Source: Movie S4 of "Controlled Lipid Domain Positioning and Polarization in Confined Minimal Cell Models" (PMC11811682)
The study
The authors use giant unilamellar vesicles (GUVs), cell-sized synthetic lipid membranes with no living cells, as minimal cell models. They confine them in microfluidic channels and study how liquid-ordered (Lo) and liquid-disordered (Ld) lipid phases are arranged in the membrane.

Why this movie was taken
It shows one GUV of DPPC/DOPC/cholesterol (40/35/25 mol %), described as Ld-rich, in a straight square channel (designed width and height 40 µm). Its middle touches the channel walls; its two ends are free. It was loaded at 50 °C, above the mixing temperature, the flow was stopped, and it was left to cool to room temperature. Only the Rhodamine-DHPE channel is shown, in grey: this dye accumulates in Ld, so bright means Ld. One fluorescence image every 20 s for 1 h; printed clock in min:s. Scale bar 20 µm.

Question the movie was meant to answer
How does the distribution of the Ld marker over the confined membrane change during the hour, and where?

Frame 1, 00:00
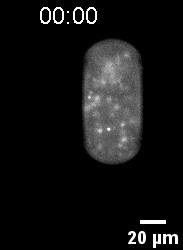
The system is a single lipid membrane with no cell behind it, a closed bilayer of DPPC, DOPC and cholesterol. When warm, the three lipids mix in one fluid phase. As this type of mixture cools through its mixing temperature, saturated DPPC and cholesterol pack into Lo domains, while unsaturated DOPC is left in a looser Ld phase that takes up Rhodamine-DHPE. In free vesicles, such domains usually diffuse, collide and fuse, because merging shortens the costly Lo/Ld boundary. Here the channel adds geometry: the membrane is pressed into a capsule about 45 µm wide and 95 µm long, with a flattened middle along the walls and two freely curved caps. The experiment asks whether cooling sorts the phases between these regions, through differences in curvature, bending stiffness or wall contact.

At the start, the membrane appears still mixed, or its domains are too small to resolve: the Ld marker is spread fairly evenly over middle and caps, with no dark, sharp-edged Lo patches and no cap enrichment. The bright puncta and hazy patches, mostly over the middle, are probably small vesicles or lipid aggregates inside or attached to the GUV, several out of focus, though small Ld-rich patches cannot be excluded from one frame.

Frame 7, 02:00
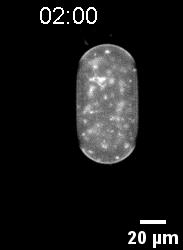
The membrane is probably still mixed, and the bright cap outlines come from its geometry rather than from phase sorting. At 02:00 the Ld marker outlines both caps as bright arcs that end abruptly where the membrane meets the walls, while the side membranes carry only a thin, dim line. If Ld were collecting in the caps, an Lo label should fade there. In the companion recording of this same GUV with an Lo marker (Movie S3), both markers brighten along the cap rims at this time, the Lo marker even more strongly. The likelier reason is that the free caps curve up through the focal plane, so more membrane is seen edge-on there than along the flat walls.

Focus also matters: the rims were only faintly brighter at 00:40 and 01:00, and the arcs are clear only in this sharper frame.

Bright spots and patches remain over the middle; one pair stays close through 01:40 while slowly shifting, as membrane-bound vesicles might. No sharp-edged Lo domain is visible, so cooling has not yet produced resolvable demixing.

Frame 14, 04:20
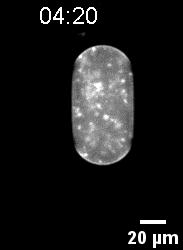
The membrane shows no clear progress in phase sorting over this interval, although it has presumably kept cooling. The Ld marker again traces both caps as bright arcs at 04:20, much as at 02:00; they look broader and weaker in the softer-focus frames between, so their return is not new enrichment. Away from their outlines, the caps are no brighter than the background membrane of the middle, which fits an edge-on view of a mixed membrane: the change in membrane angle, or optical effects at the channel wall, can end the arcs sharply without a phase boundary.

The bright structures rearrange within 20 s, while a loose cluster persists on the wall-confined middle, nearer one cap. Some are angular or string-like, such as a bent strand at 03:40–04:00. Line tension would round fluid Ld domains, so these are more probably mobile vesicles or lipid aggregates inside or attached to the GUV. They show no steady coarsening, and no resolvable dark Lo patch appears.

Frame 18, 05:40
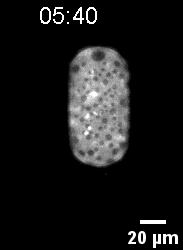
The membrane has now demixed: Lo domains have separated out as many round, Rhodamine-DHPE-poor islands in a continuous Ld phase, as expected for an Ld-rich mixture cooled below its mixing temperature. Their round shape indicates that both phases are fluid, with line tension shortening their boundaries. Demixing began before 05:40: vague dark patches appear near the sides and caps by 05:00, and one cap holds a distinct dark domain at 05:20. The sudden view of many small domains at 05:40 partly reflects focus moving onto the wall-facing membrane.

Domains on the wall-confined middle are mostly 2–5 µm across, whereas the largest, about 10 µm, lies in a cap, and other larger ones lie near the cap bases and sides. Domains there probably fuse faster, because the nearby wall slows membrane flow in the middle, though earlier nucleation is possible. Lo is present in both caps, so neither phase has yet sorted by region.

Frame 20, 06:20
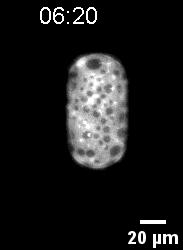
The Lo domains are coarsening while the vesicle itself shortens. The wall-confined middle carries fewer, larger islands: roughly 25 at 06:20, many about 4–6 µm across, where nearly 40 were packed at 05:40. Fusion probably drives this, since merging shortens Lo/Ld boundary, although cooling may also add Lo to existing domains. Between 06:00 and 06:20 one cap draws in, shortening the GUV by about 4 µm (nearly 5%) with little change at the other end or in width. Membrane condensation on ordering, with water leaving or a transient pore, could cause so sudden a step, but the movie does not report it.

The clearest likely fusion is at the base of the other cap. A small domain and a dim patch on the adjacent side give way to one elongated domain at 06:00, rounder and about 9 µm across by 06:20, as line tension would round a fluid merger. A pair at the other side of that cap stays separate, so contact does not always lead quickly to fusion.

The largest Lo domain moves inward with the retracting cap and grows slightly to about 12 µm. Ld is still not sorted into the caps.

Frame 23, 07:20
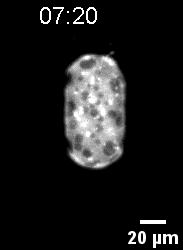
The Lo domains keep coarsening, but on the wall-confined middle the loss of islands has slowed: about 20 remain at 07:00, a sharp frame, against roughly 25 at 06:20. At 07:20 brighter out-of-focus vesicles hide part of the middle, so further thinning there is uncertain.

Lo now also builds up along the sides. Two neighbouring islands near one side at 07:00 give way to a single patch about 9 µm across at 07:20, a probable fusion, and another pair comes into contact farther along that side. Some islands seem to shift outward, perhaps because membrane near the channel corners is freer to flow. The pair at one cap base drifts apart instead of fusing, so encounters do not always end in merger.

At 07:20 the outline is interrupted at two cap bases, probably where Lo domains are seen edge-on, while Ld lines both cap rims. A roughly 12 µm Lo domain persists in one cap, little changed in size, so the caps are not yet given over to either phase.

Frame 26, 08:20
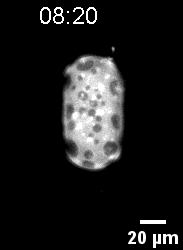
Lo keeps building up along the sides and cap bases by fusion, while islands on the wall-confined middle barely coarsen. The touching pair on one side at 07:20 is a single domain about 12 µm long by 07:40. At a cap base, two islands are replaced by one large Lo domain reaching the membrane edge, probably by merging with the Lo inferred from the outline gap there. Both changes take no more than 20 s, as expected for line tension joining fluid domains.

The middle keeps a similar set of about 15 islands, mostly 2–6 µm, from 07:40 to 08:20, with close neighbours staying separate. Drag from a thin water film at the wall probably limits encounters and drainage between domains: hydrodynamic theory predicts a steep fall in the mobility of large domains when a membrane lies close to a solid support (PMC6023006).

Ld remains the continuous phase, but it has not claimed the caps: one keeps its large Lo domain, and the other now shows Lo near its pole.

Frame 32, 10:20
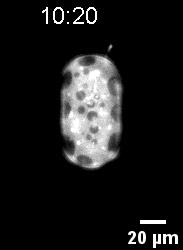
The Lo domains still coarsen by fusion, and now do so on the wall-confined middle as well. Two neighbouring islands there become one irregular patch by 08:40, which rounds to about 8 µm by 09:00. Wall drag therefore probably makes encounters rare, but does not stop fluid domains merging once they meet. The small pair farther along stays separate.

In one cap, a round domain and the Lo near the pole are replaced by a single oval about 13 µm long between 08:40 and 09:00. Two islands on one side also appear as one long patch by 09:20, probably by fusion.

The large domain at one cap base shifts outward onto the adjacent side, so the biggest Lo domains now line the sides, cap bases and both poles, surrounding smaller islands in the middle. Lo collecting where membrane is less confined fits easier flow there. Ld stays continuous, without cap sorting. Notches in middle domains at 10:20 are probably overlying vesicles.

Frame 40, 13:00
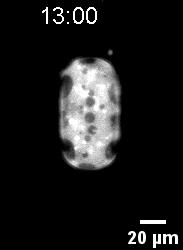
Lo keeps draining from the wall-confined middle into larger domains along the edges. The clearest case is an island about 7 µm across. It moves outward until it lies close to one side by 12:40, then is gone at 13:00 as the Lo domain beside it lengthens to about 16 µm, a probable fusion. This supports the earlier impression of outward drift, perhaps because domains are more mobile near the channel corners, though one case cannot exclude chance diffusion.

Encounters elsewhere remain unproductive: the small pair in the middle separates from about 5 to 13 µm as one member moves toward a cap. Several middle islands line up along the long axis without fusing. Notches in islands appear and disappear between frames, confirming that overlying vesicles cause them.

In the caps, Lo moves to the poles and is seen more edge-on. The outline gaps at the bases of one cap now coincide with resolved Lo domains, so the arcs there probably do end at phase boundaries. Ld remains continuous, and Lo at both poles still argues against complete sorting of Ld into caps.

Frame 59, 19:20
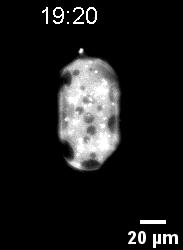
Lo coarsens mainly by occasional fusion in the wall-confined middle, while the large cap domains move around. By 13:20 the 7 µm island nearest one cap and its small neighbour form one notched patch, rounded to about 8 µm by 13:40. That roughly equals their combined area, supporting fusion. Later notches and apparent shrinkage in this island, as at 14:00 and 19:20, are probably overlying vesicles; vesicles also break up the view of the 6 µm island flanking the row around 13:00–13:40, which then reappears whole in the same place. The three aligned larger islands still do not fuse with one another, consistent with wall drag making encounters rare.

In one cap, a base domain is still there at 19:00, though narrowed since 18:20, and by 19:20 a straight, oblique edge replaces it. In Movie S3, the Lo-labelled view of this GUV, Lo brightens along the membrane beside this edge, so Lo there is seen edge-on rather than lost. The polar domain stays separate, about 13 µm wide.

In the other cap, Ld borders the pole at 19:20 while a dim, probably Lo patch occupies one shoulder. Lo therefore shifts within the caps without leaving them to Ld.

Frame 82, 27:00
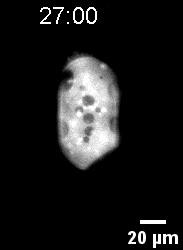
Lo is consolidating at the ends into fewer, larger domains, while the wall-confined middle is nearly arrested. In the cap with the oblique edge, the polar domain lasts through 20:00 and is gone at 20:20, when the edge suddenly reaches the pole and lengthens from about 20 to nearly 30 µm. This is a probable fusion with the Lo behind the edge, seen edge-on and so dark. The Lo marker in Movie S3 follows a rounded cap beyond the edge, so the cap has not flattened and the edge is a phase boundary. A small island drifts to this edge by 22:00 and is absent by 23:20, another probable fusion. The other base domain stays as a notch through 26:00 and is gone by 26:20, too quickly for slow fading; it probably merged or slipped out of view. The edge is then about 32 µm long.

In the middle, the row of four islands and the two flanking ones keep nearly the same size and place for almost 8 min. The closest pair nearly touch without fusing, as expected if wall drag slows drainage of the Ld between them. Lo thus increasingly occupies the freer caps rather than leaving them to Ld.

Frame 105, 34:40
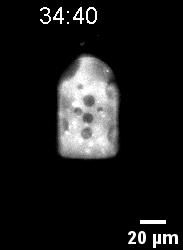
One end of the GUV becomes capped by Lo. The long-lasting oblique edge is unchanged at 34:00, becomes a shallow outward-bowed boundary at 34:20, and is a straight Ld boundary about 43 µm long by 34:40, spanning the channel and leaving no visible Ld beyond it. A single large Lo domain has therefore probably swung over the pole within 40 s, so that its boundary forms a ring seen edge-on. The Lo marker in Movie S3 fills the rounded cap beyond, and the vesicle keeps its full length, so the Ld edge is a phase boundary and not a flattened end.

In the other cap, the dark domain at one base spreads at the same moment, by 34:20, into a shoulder whose border extends about 25 µm toward the pole, while Ld still covers the pole. The two ends may be responding to one movement of the membrane, though coincidence is possible.

In the wall-confined middle, the nearly touching pair becomes one island about 8 µm across by 29:40, close to its combined area. Arrest was therefore incomplete, although the remaining islands barely move afterward. Ld is increasingly left in the confined middle.

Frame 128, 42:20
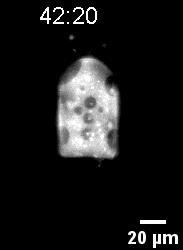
The phase pattern is now close to arrested: Lo at the ends and sides still shifts, but no clear fusion occurs in almost 8 min. At the Lo-capped end, the straight Ld boundary persists throughout and by 42:20 is slightly uneven, even bowed inward. A closed, free membrane end would normally bulge outward, so this further favours a phase boundary with unlabelled Lo beyond it.

In the opposite cap, the dark shoulder now appears as a dim patch with a curved inner border about 20 µm long, confirming it as poorly labelled Lo rather than missing membrane. A dim patch also lies on the other shoulder, and a dark gap opens at its base, probably where Lo is edge-on. Ld keeps a strip reaching the pole, so this end is only partly Lo.

In the wall-confined middle, the islands keep their size and place, as expected under strong wall drag; vesicles over the one nearest the straight boundary explain its apparent break-up. Domains on the sides remain more mobile: one has moved roughly 8 µm toward the Lo-capped end.

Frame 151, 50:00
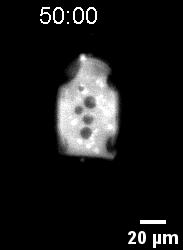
Lo keeps gaining ground at the ends and edges, while the wall-confined middle stays nearly arrested. In the partly Lo cap, the dark gap at one base widens and the opposite shoulder patch shifts outward. By 50:00 they pinch the Ld between them into a neck about 23 µm wide that still reaches the pole. The membrane itself probably has not narrowed, because dim Lo remains visible beside the neck.

Near the Lo-capped end, one side domain slides about 6 µm toward the straight boundary and opens a gap in the outline. Only a thin strip of Ld separates it from the Lo beyond, so they have not visibly fused. The domain on the other side drifts outward and dims.

The four larger middle islands hold their places, and the one nearest the straight boundary is again round and intact, confirming that vesicles had only covered it. A small flanking island escapes: between 45:40 and 46:40 it moves about 7 µm toward the side, lingers there with weaker contrast, and is gone by 48:40. It probably slipped around the channel corner or joined Lo out of view, though dissolving into larger domains is possible. Its sudden mobility suggests a weaker hold near the corner than in the middle.

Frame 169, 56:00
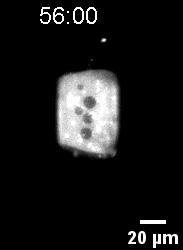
The second cap is taken over by Lo, so Ld is left as a band around the confined middle, with Lo at both ends. By 51:00 the dark gap at this cap's base has refilled with Ld, showing that Lo there was mobile. An Ld strip still reaches the pole, flanked by the other Lo patch. That patch's curved border becomes a straight oblique edge by 55:00. The strip still reaches the pole at 55:40, then withdraws within 20 s, leaving a nearly flat boundary across the channel at 56:00. Lo probably merged or slid over the pole, favoured by a shorter boundary and possibly by unhindered flow on free membrane. This repeats the other end's sequence, and in Movie S3 the Lo marker now fills this rounded cap as well.

At the other end, the boundary advances along one side at 51:40 as the dim side domain disappears, a probable fusion within 20 s. The opposite notch persists through 55:40 and is closing to a dim corner patch at 56:00. Lo at the ends thus stays mobile and able to merge, whereas the islands on the wall-confined middle still barely move.

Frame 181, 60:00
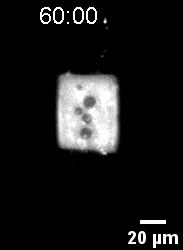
The membrane finishes sorting into three regions: an Ld band about 58 µm long around the wall-confined middle, and two Lo caps. At one end, a boundary still bowed outward at 56:00 is flat by 56:20. At the other, it stays oblique while a dim Lo patch, about 8 µm across, sits at the corner through 58:00; by 58:40 the patch is gone and the boundary runs nearly straight across, a probable fusion with the Lo cap. Line tension explains the straightening, since a perpendicular ring is the shortest boundary around the channel.

The five middle islands keep their places, still unfused; only vesicles crossing them alter their outlines.

Over the hour, the Ld marker thus leaves the caps for the middle, and the Lo-labelled recording of this GUV (Movie S3) shows the caps filled by Lo. Bending stiffness alone would favour Ld in curved caps. A fixed attraction of Ld to the wall is also unlikely to be the main cause, because in the same study's Lo-rich GUVs the arrangement is reversed, with Ld in the caps. In both mixtures the minority phase ends up on the free ends, probably because its domains move and merge there more easily and need only a short ring of boundary.

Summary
This cell-free membrane sorts itself by lipid demixing, line tension and confinement. At 00:00 the warm bilayer appears mixed, with Rhodamine-DHPE spread over middle and caps. Demixing becomes visible from about 05:00, and by 05:40 many round, dye-poor Lo domains sit in continuous Ld. Fusion then coarsens them: by 13:00 the largest line the sides, cap bases and poles, leaving fewer islands on the wall-confined middle. Drag from the nearby wall probably makes encounters there rare, while Lo on freer membrane keeps moving and merging.

In one cap, Lo gathers behind an oblique edge from 19:20, takes in the polar domain at 20:20, and swings over the pole between 34:00 and 34:40, leaving a straight boundary across the channel. The other cap holds partial Lo until its Ld strip withdraws between 55:40 and 56:00. Boundaries straighten by about 58:40, as line tension favours. At 60:00 an Ld band about 58 µm long surrounds the middle, with five Lo islands left in it and Lo at both ends.

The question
The Ld marker changes from near-uniform (00:00), to a continuous phase perforated by Lo domains everywhere (05:40–06:20), to a band around the wall-contacting middle (60:00). It leaves the free caps one after the other: one by 34:40, the second by 56:00. Lo also leaves the sides, but not the middle completely. For Ld, the movie answers clearly; 00:00, 06:20, 13:00, 34:40 and 60:00 show the sequence. For Lo this single channel answers only partly, but the two-label recording of the same GUV (Movie S3) shows Lo marker filling both rounded caps, which excludes loss or flattening of the ends. The cause of sorting is not shown. The same study's Lo-rich GUVs place Ld in the caps, so the minority phase goes to the free ends in both mixtures. This argues against a fixed preference of one phase for the wall or for curvature. Other scaffolded vesicles likewise show that geometry and overall composition together set where phases lie (PMC7474073).

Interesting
1. The capsule shortens in a step, by about 4 µm (nearly 5%) between 06:00 and 06:20, just as domains coarsen. One end draws in, width hardly changes, and the length seen with the Lo marker then stays nearly constant. An earlier loss of about 4 µm in the first 2 min may be partly refocusing. Sure of the step, unsure of the cause: lipid ordering, water loss, a transient pore or filling of the channel corners could contribute. An encapsulated dye and 3D imaging during controlled cooling would test it.

2. Five middle islands persist, nearly fixed, for the last 25 min, while a sixth, smaller one moves 7 µm toward the side within a minute and disappears. Wall drag could trap those in the middle, since theory predicts a steep fall in mobility for large domains close to a support (PMC6023006), but repulsion between bulged domains could also prevent fusion. Changing wall coating or film thickness, tracking islands and imaging their height would separate these.

3. The caps convert about 20 min apart, and each cap's last change takes only 20–40 s. This suggests that accumulated Lo must cross a geometric threshold, after which a ring around the channel is the shorter boundary. A guess from one vesicle; varied Lo fraction and channel width, and reheating cycles, would test it.

